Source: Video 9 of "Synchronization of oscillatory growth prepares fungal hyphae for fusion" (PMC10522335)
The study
The authors film living hyphae of the nematode-trapping fungus Arthrobotrys flagrans, growing alone or near another hypha, and follow fluorescently tagged proteins to ask how hyphae grow and communicate before cell fusion.

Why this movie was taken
Other markers were filmed at hyphal tips; this one looks at the actin cytoskeleton. The strain expresses Lifeact-GFP (green, labels actin filaments) from the tubA promoter; no other mutation or treatment is stated. Hyphae grow on thin low-nutrient agar and were imaged by confocal microscopy (63x oil objective, 488 nm). The label on the movie reads "Time course of Lifeact-GFP during a hyphal fusion event". There is one colour channel, and no clock is visible in the frames seen. The frame interval is not stated. Scale bar 2 µm; it is drawn shorter in the last frame than in the first, so the magnification changes and the file may join two separate recordings (unsure).

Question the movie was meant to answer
Where is the Lifeact-GFP signal in each of the two hyphae, and does it change over time?

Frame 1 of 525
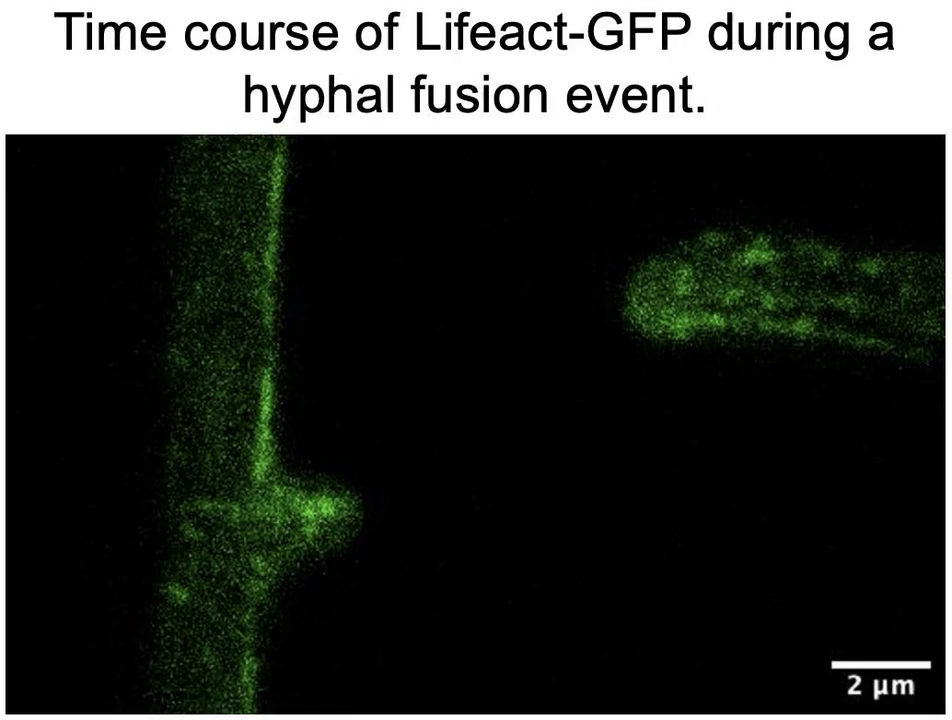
Two living hyphae of *Arthrobotrys flagrans* are poised for possible fusion, each with a growing or potentially growing tip. Hyphae are walled, turgor-driven tubes. In other filamentous fungi, actin cables carry myosin-driven secretory vesicles to the apex, which adds membrane and wall there, while cortical actin patches mark endocytosis just behind it. Before fusing, hyphae redirect growth toward one another; in *Neurospora*, partner cells take turns sending and receiving signals, with signalling proteins alternating at the two tips. Lifeact-GFP binds filamentous actin, so here it can show whether the growth machinery at each tip stays steady or changes during such an exchange.

At the start, the tips are still separate, roughly 6–7 µm apart. One hypha has a short side bulge, about 2 µm long, with actin concentrated near its tip and a faint strand reaching back into the parent tube, as expected if a new growth site is being supplied. Its trunk holds mostly diffuse signal, plus bright cortical stretches along the flank bearing the bulge, probably long cables lying in focus. The facing hypha carries scattered patches and lengthwise strands behind a more diffusely labelled apex, an arrangement typical of an elongating tip. One frame cannot show whether either tip is growing or whether actin alternates between them.

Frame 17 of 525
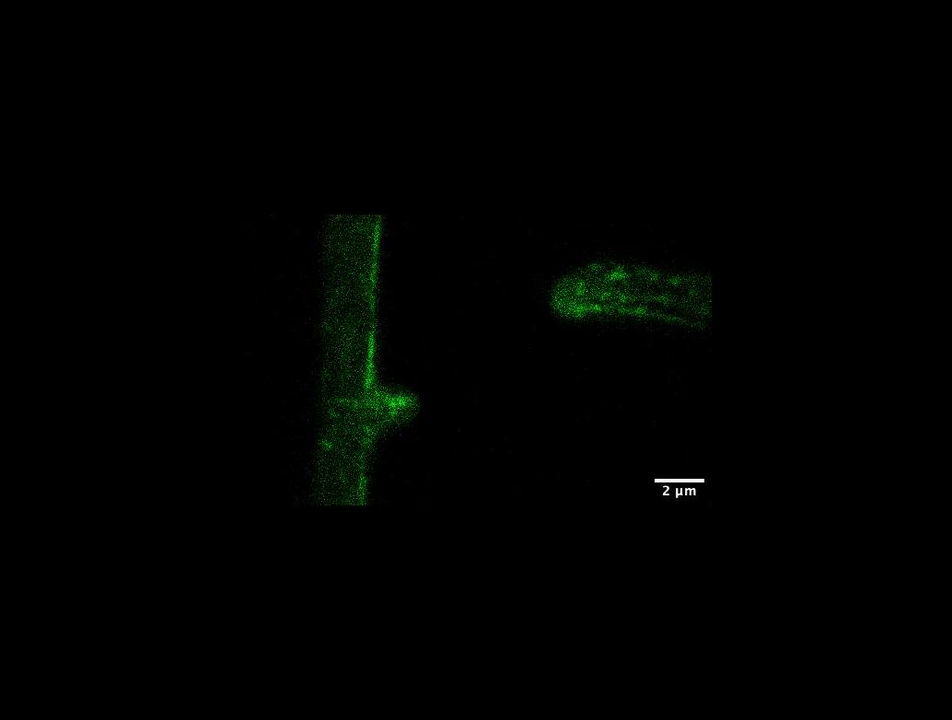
Neither hypha has visibly advanced or rearranged its actin. The side bulge and the facing tip are still about 6.4 µm apart when measured against the smaller scale bar, so the apparent shrinkage is only a change in magnification. Even individual actin structures match: the bright spot near the bulge apex, the strand running back into the trunk, and each patch behind the facing tip.

In other filamentous fungi, endocytic actin patches assemble and disappear within tens of seconds, so a pattern this well preserved probably means that both views show the same time point, with the opening view acting as a title still. The match is therefore not evidence that actin is stable, or that either tip has paused. This moment is best treated as the starting state, with filamentous actin present at both tips at once; whether it later alternates between them remains open.

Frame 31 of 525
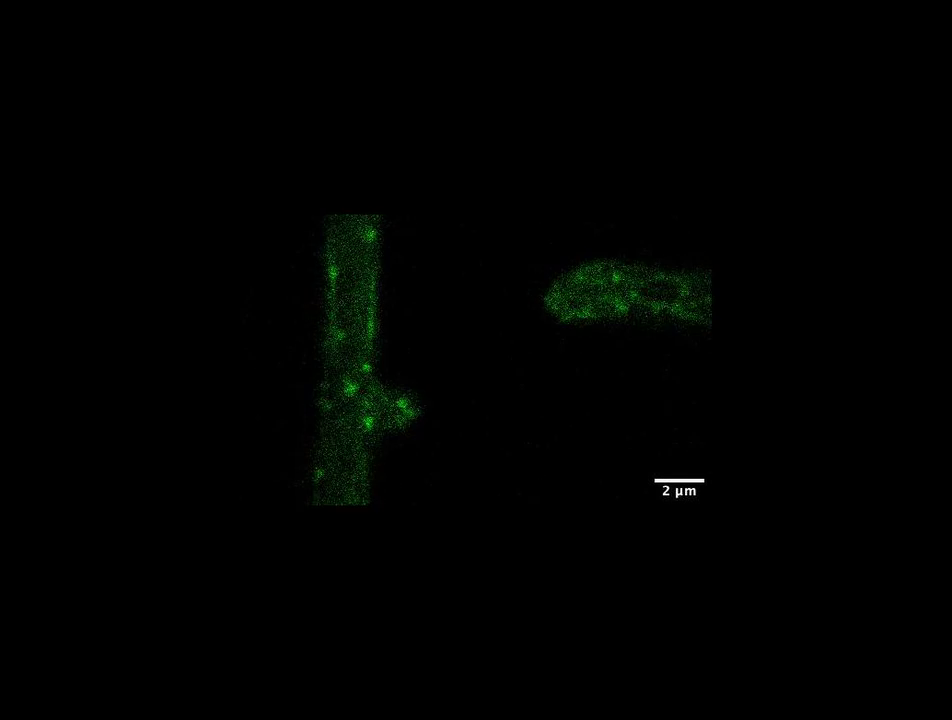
Both hyphae are now turning over their actin quickly, much faster than their tips move. The facing hypha has advanced only about 0.1 µm and the bulge hardly at all, so they remain over 6 µm apart. In the bulge, the bright apical focus first shifted to one side, then vanished from the apex while patches crowded the neck, and is now back as spots at the tip. The strand into the parent tube is gone and the long flank cable has faded, leaving scattered patches around the bulge's base. Cables have probably disassembled or left the focal plane, while the patches fit endocytic sites.

In the facing hypha, a brief apical concentration gave way to diffuse signal, then scattered subapical patches. Both tips were bright together and then both apices dimmed, so there is no sign of alternation yet, though this interval is short. This turnover supports reading the opening view as a still.

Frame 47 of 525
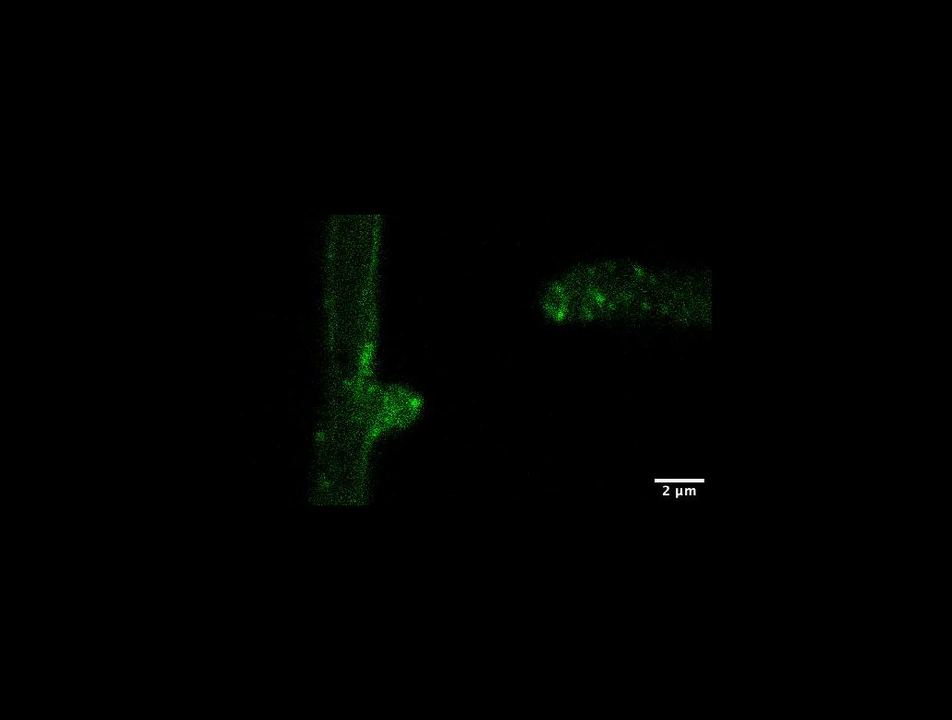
The bulge has rebuilt its apical actin and reconnected it to the parent hypha. Its few spots first gave way to dense signal filling the bulge, brightest near the base; the focus then lay closer to the front and now forms a compact spot at the apex. Its mean Lifeact-GFP signal has risen by more than half since the previous moment. Meanwhile scattered patches in the trunk thinned out, and the flank cable reappeared, with a bright stretch about 1 µm long ending at the neck. Cables converging there could carry secretory vesicles into the bulge, although a focal shift may contribute. The cable loss noted earlier was therefore temporary.

The facing hypha's apex was dim as the bulge filled, then gained bright patches on the side nearer the bulge. This could be early reorientation toward the partner, but the tip has not turned. The bulge has brightened while the facing apex as a whole stayed weak, so the tips are out of step here, though one such interval is not alternation. Both tips are elongating slowly, by about 0.2 µm each, which brings them to about 5.9 µm apart.

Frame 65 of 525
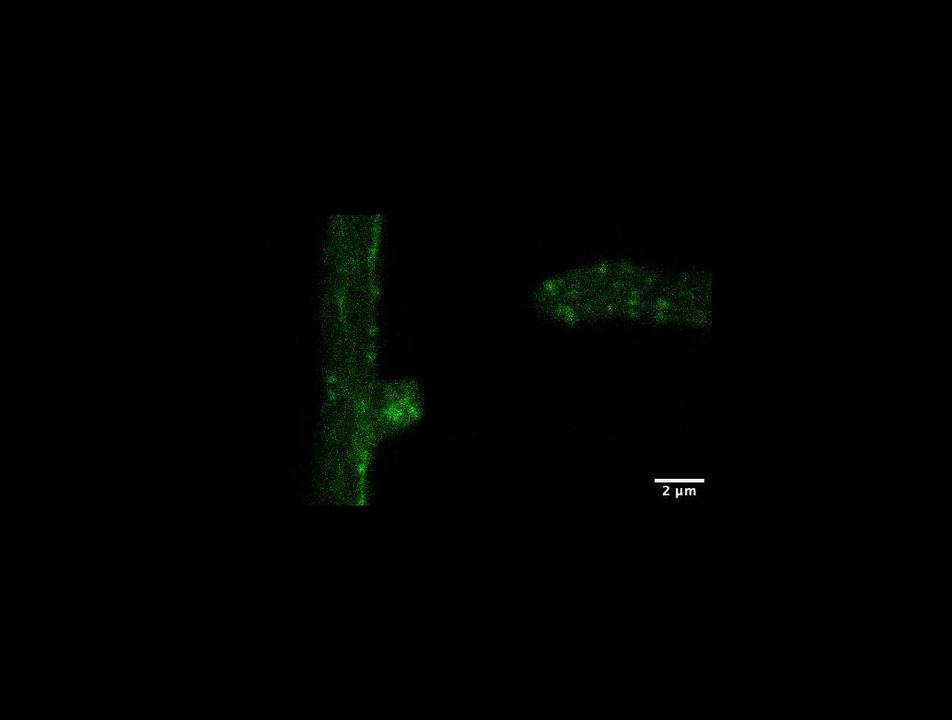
The bulge reaches its first actin maximum near frame 57 and then starts to dim, moving its actin around all the while. Lifeact-GFP spreads from the apical spot around the bulge's rim and base, regathers near the tip, spreads along the rim again, and now sits as a clustered mass inside, set back from the apex. A thin cable briefly crosses the parent hypha obliquely into the neck, then is lost from view. This is the clearest sign yet of a filament track that could deliver vesicles into the bulge, although no cargo is labelled. The flank cable's bright stretch is gone, leaving separate cortical spots there, probably endocytic patches.

The facing hypha gathers a little actin at its apex on the side away from the bulge, then disperses it into scattered patches. This weakens my suggestion of early reorientation. Its apical signal stays near its lowest level while the bulge is at its brightest, an opposed state that alternation would produce, but one maximum cannot establish a pattern. Each tip advances about 0.2 µm, leaving roughly 5.6 µm between them.

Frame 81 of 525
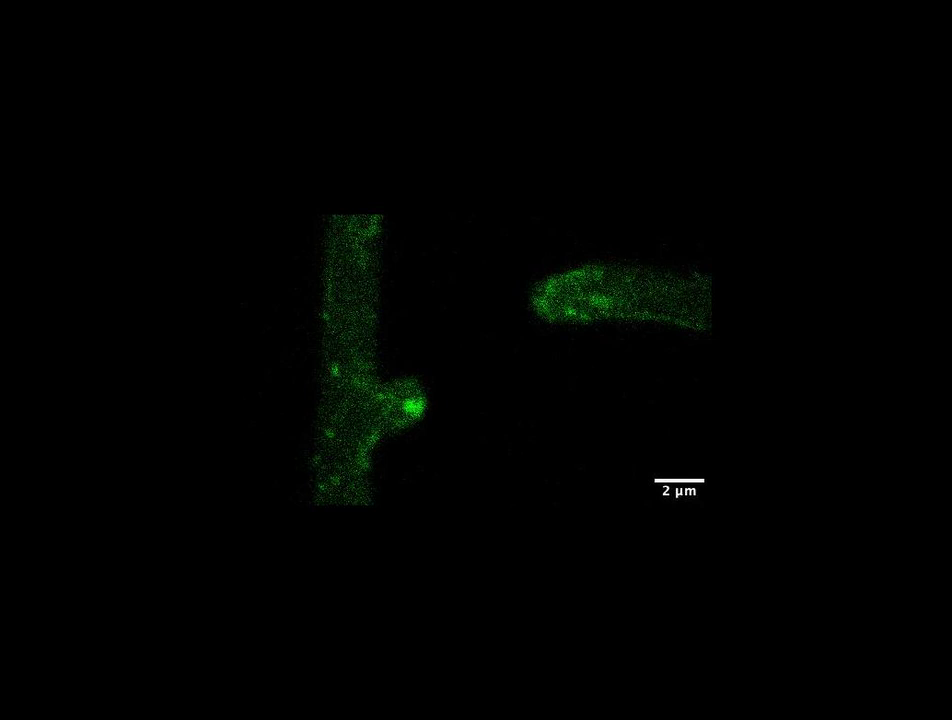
The bulge clears its actin focus and rebuilds it, ending with the focus at the apex, while the facing hypha recovers from its weak state. The bulge's internal cluster disperses until the bulge is almost evenly dim, with spots at its base. A compact spot then forms behind the tip, breaks into several spots, and regathers as one bright focus at the apex. Patches at the neck give way to faint strands leading toward this focus, probably cables that could deliver vesicles. In *Aspergillus nidulans*, tip actin assembles and disassembles in pulses linked to calcium influx and stepwise growth. A similar cycle could operate here, but calcium is not labelled.

The facing hypha shifts from scattered patches to a brighter apical rim, then a spot just behind it, and now a cortical cap with subapical patches. Its apical signal climbs by nearly half just after the bulge has passed its maximum and dimmed, so the two tips are staggered. The bulge's small, intense apical focus still shows that neither tip is switched off. Both tips keep advancing, about 0.2 µm each, leaving about 5.3 µm between them.

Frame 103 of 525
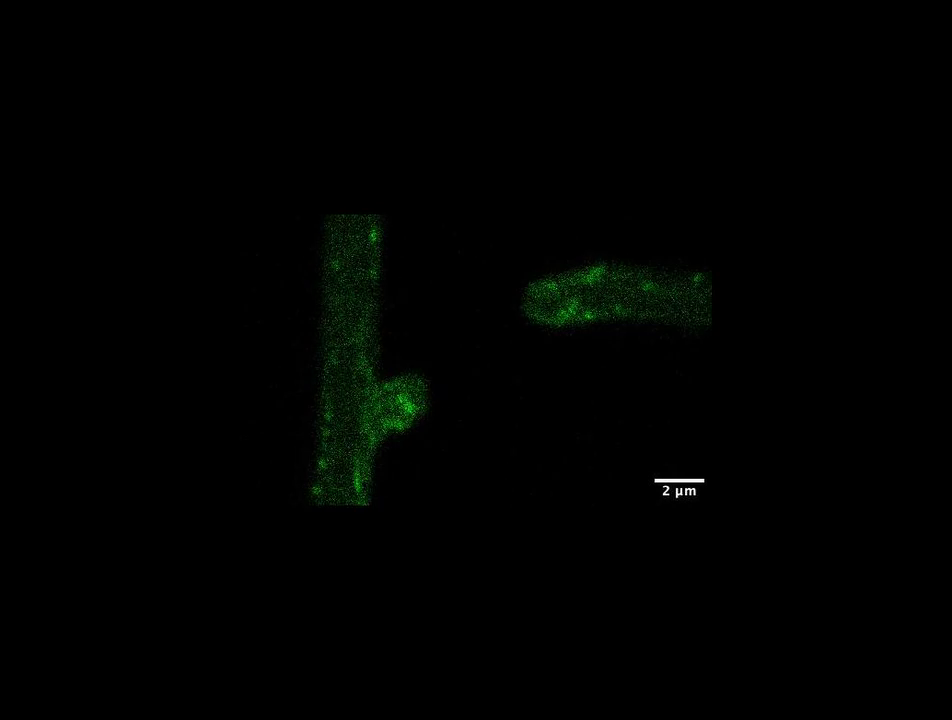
The facing hypha reaches an actin maximum and then dims, while the bulge stays mostly between build-ups. In the bulge, the apical focus moves back and splits into several spots. Dense signal briefly fills the front near frame 92, breaks into patches around the rim and neck, and nearly clears before a small cluster forms behind the apex. This second clearing and regathering fits the pulse idea, but the short rise at the front makes the bulge's rhythm irregular so far. A cable along the trunk flank persists through most of this, so the supply route probably outlasts each apical focus.

The facing hypha builds a cable along its side nearer the bulge while its apex is bright; the cable then fades, leaving patches behind a dimmer apex. The tip does not turn, so this is not yet reorientation. Its maximum near frame 87 follows the bulge's earlier maximum by about 30 frames, so the build-ups are staggered, although both tips hold actin. The facing tip advances about 0.3 µm and the bulge about 0.2 µm, narrowing the gap to about 4.8 µm. Since the start, the two have grown about 1.0 and 0.7 µm, at a slow and nearly steady pace.

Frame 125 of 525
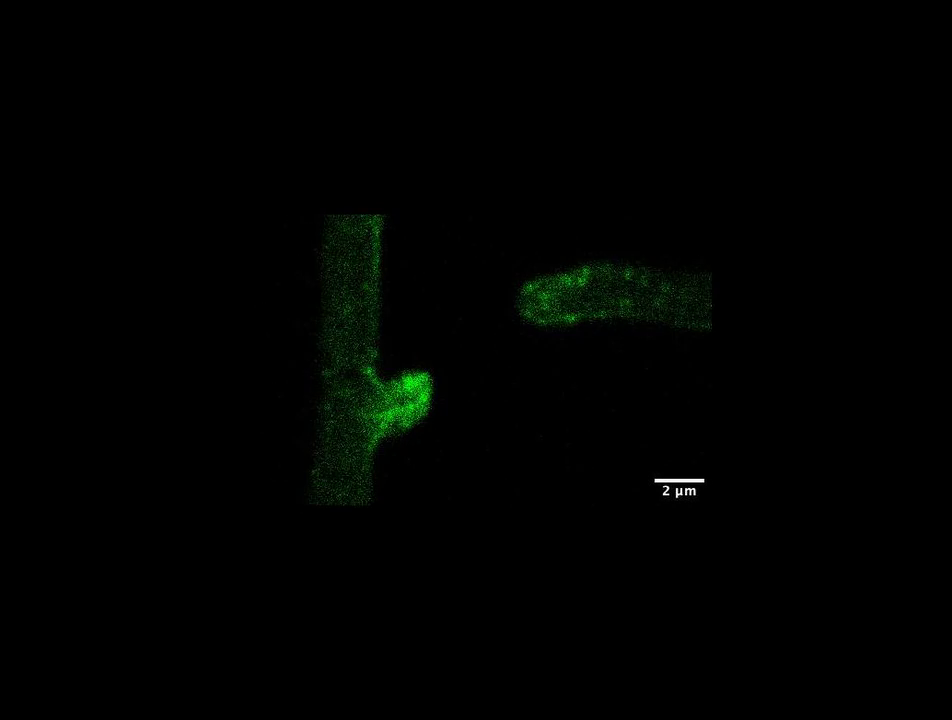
The bulge is now packing itself with filamentous actin, roughly doubling its mean signal, a stronger and longer-lasting build-up than its earlier brief apical spots. Discrete patches near its tip come first, then patches and strands fill it back to the neck. By the end it is the brightest it has been, with streaks running from the neck to a dense front on the side nearer the facing hypha. The trunk does not brighten and loses many patches, so this is local assembly or recruitment, though some focal shift is possible. The flank cable is first prominent on one side of the neck, then fades there as a fainter line appears on the other, so tracks into the bulge could come from both directions.

The facing hypha, past its own maximum, keeps cycling patches around its apex, shifting sides but never clearing, so a stronger bulge does not mean a silenced partner. Both tips advance about 0.25 µm, bringing the gap to about 4.3 µm. The bulge's lopsided front could be early steering toward the partner, but one such moment is weak evidence.

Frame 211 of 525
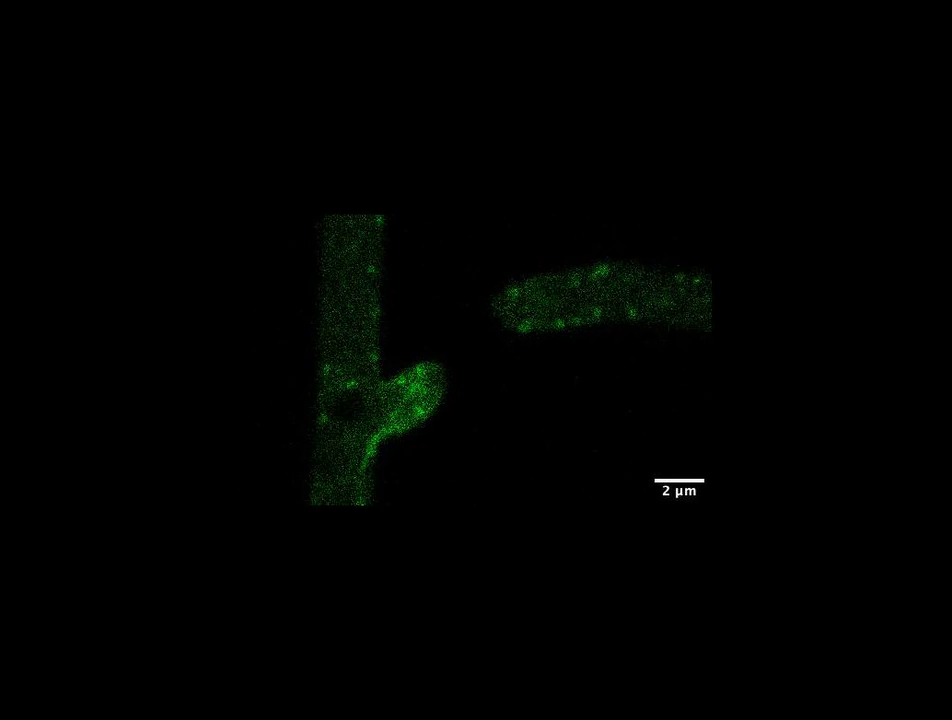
The two hyphae continue their steady elongation, and their actin build-ups now alternate visibly. The facing hypha has advanced about 1 µm and the bulge about 0.6 µm, at about the same pace per frame as before, closing the gap to roughly 2.8 µm. The bulge extends obliquely toward its partner, which better supports steering, although its apical focus sometimes swings to the far side; the facing tip grows straight.

The bulge first falls back to a small apical cluster and rim spots while the facing hypha fills its apex with actin, brightest near frame 159, and forms lengthwise cables converging there. The facing hypha then dims to scattered cortical patches as the bulge refills to a new maximum near frame 200, with a thick cable from the trunk flank running in through the neck before its signal weakens. Bulge maxima now lie about 70 frames apart, with a facing maximum between them, so a reciprocal rhythm is plausible. Neither tip switches fully off, however, and independently timed pulses could look similar over so few cycles.

The recurring flank cable probably marks a preferred supply route into the bulge. A rounded zone that excludes Lifeact-GFP has also settled in the trunk near the neck, probably a nucleus or vacuole.

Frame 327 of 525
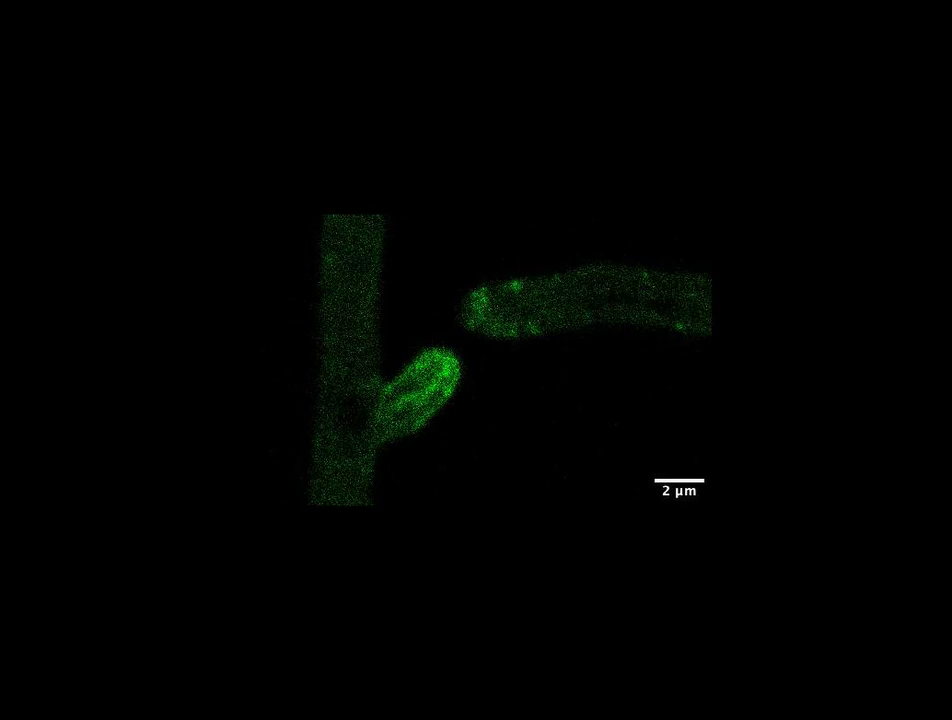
The two hyphae trade actin states again, as growth brings them to within about 0.9 µm. Early in this interval the bulge dims to a few patches while the facing hypha assembles long cables converging on its apex, near frame 237. The bulge then packs itself with bright lengthwise strands, peaking near frame 270, while its partner is reduced mainly to cortical patches. As the bulge empties to a few spots, around frame 305, the facing apex recovers modestly. Now the bulge is refilling with strands, and the partner keeps only a short apical band. The bulge's signal roughly doubles between trough and peak and repeats about every 70 frames, whereas the facing apex changes much less, so the exchange is lopsided and neither tip switches fully off. Cables probably deliver vesicles in turns, but whether signalling sets the rhythm cannot be seen.

The facing hypha has grown about 1.3 µm and the bulge roughly 0.75 µm. The facing tip now curves slightly toward the bulge, so steering is probably becoming mutual. The trunk has lost most patches, perhaps because actin is recruited into the bulge, though focus could contribute.

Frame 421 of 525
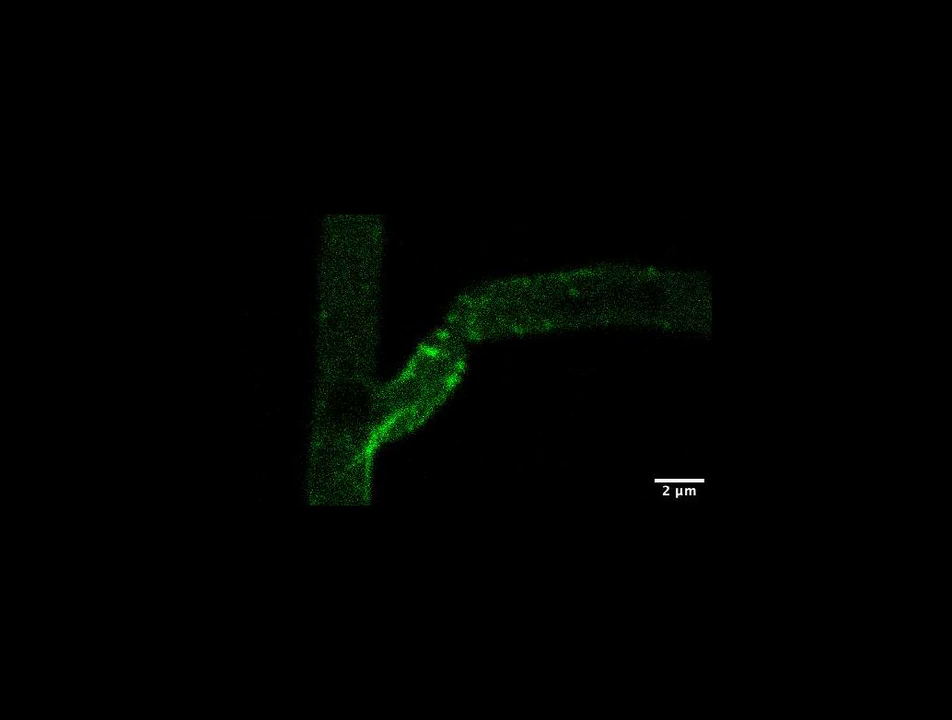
The two hyphae have closed the gap, and their tips have touched since about frames 384–391, so communication at a distance has given way to contact. Both slow over the last micrometre, sharing it about equally; after contact the facing apex bends further over the bulge tip, strengthening the case for mutual steering. The contact is already about 1.5 µm wide.

The bulge first fills to another maximum near frame 342, when the facing apex is at its dimmest. Its strands then break into patches and the bulge is dim by frame 376, after the facing apex has modestly rebrightened near 369. The bulge next carries a short bright bar behind a dim apex, then refills as the tips meet, peaking near 406 while its partner is weak. Dense strands have now given way to cortical patches, another bar beside the contact and a thick cable from the trunk flank, the recurring supply route. These could deliver membrane and wall-modifying enzymes, with patches recycling membrane, but no cargo is labelled.

The alternation therefore persists up to contact, although the facing apex changes little and forms no long converging cables this time. Nothing shows an open pore, and cytoplasmic mixing would be hard to detect if both hyphae express the same marker.

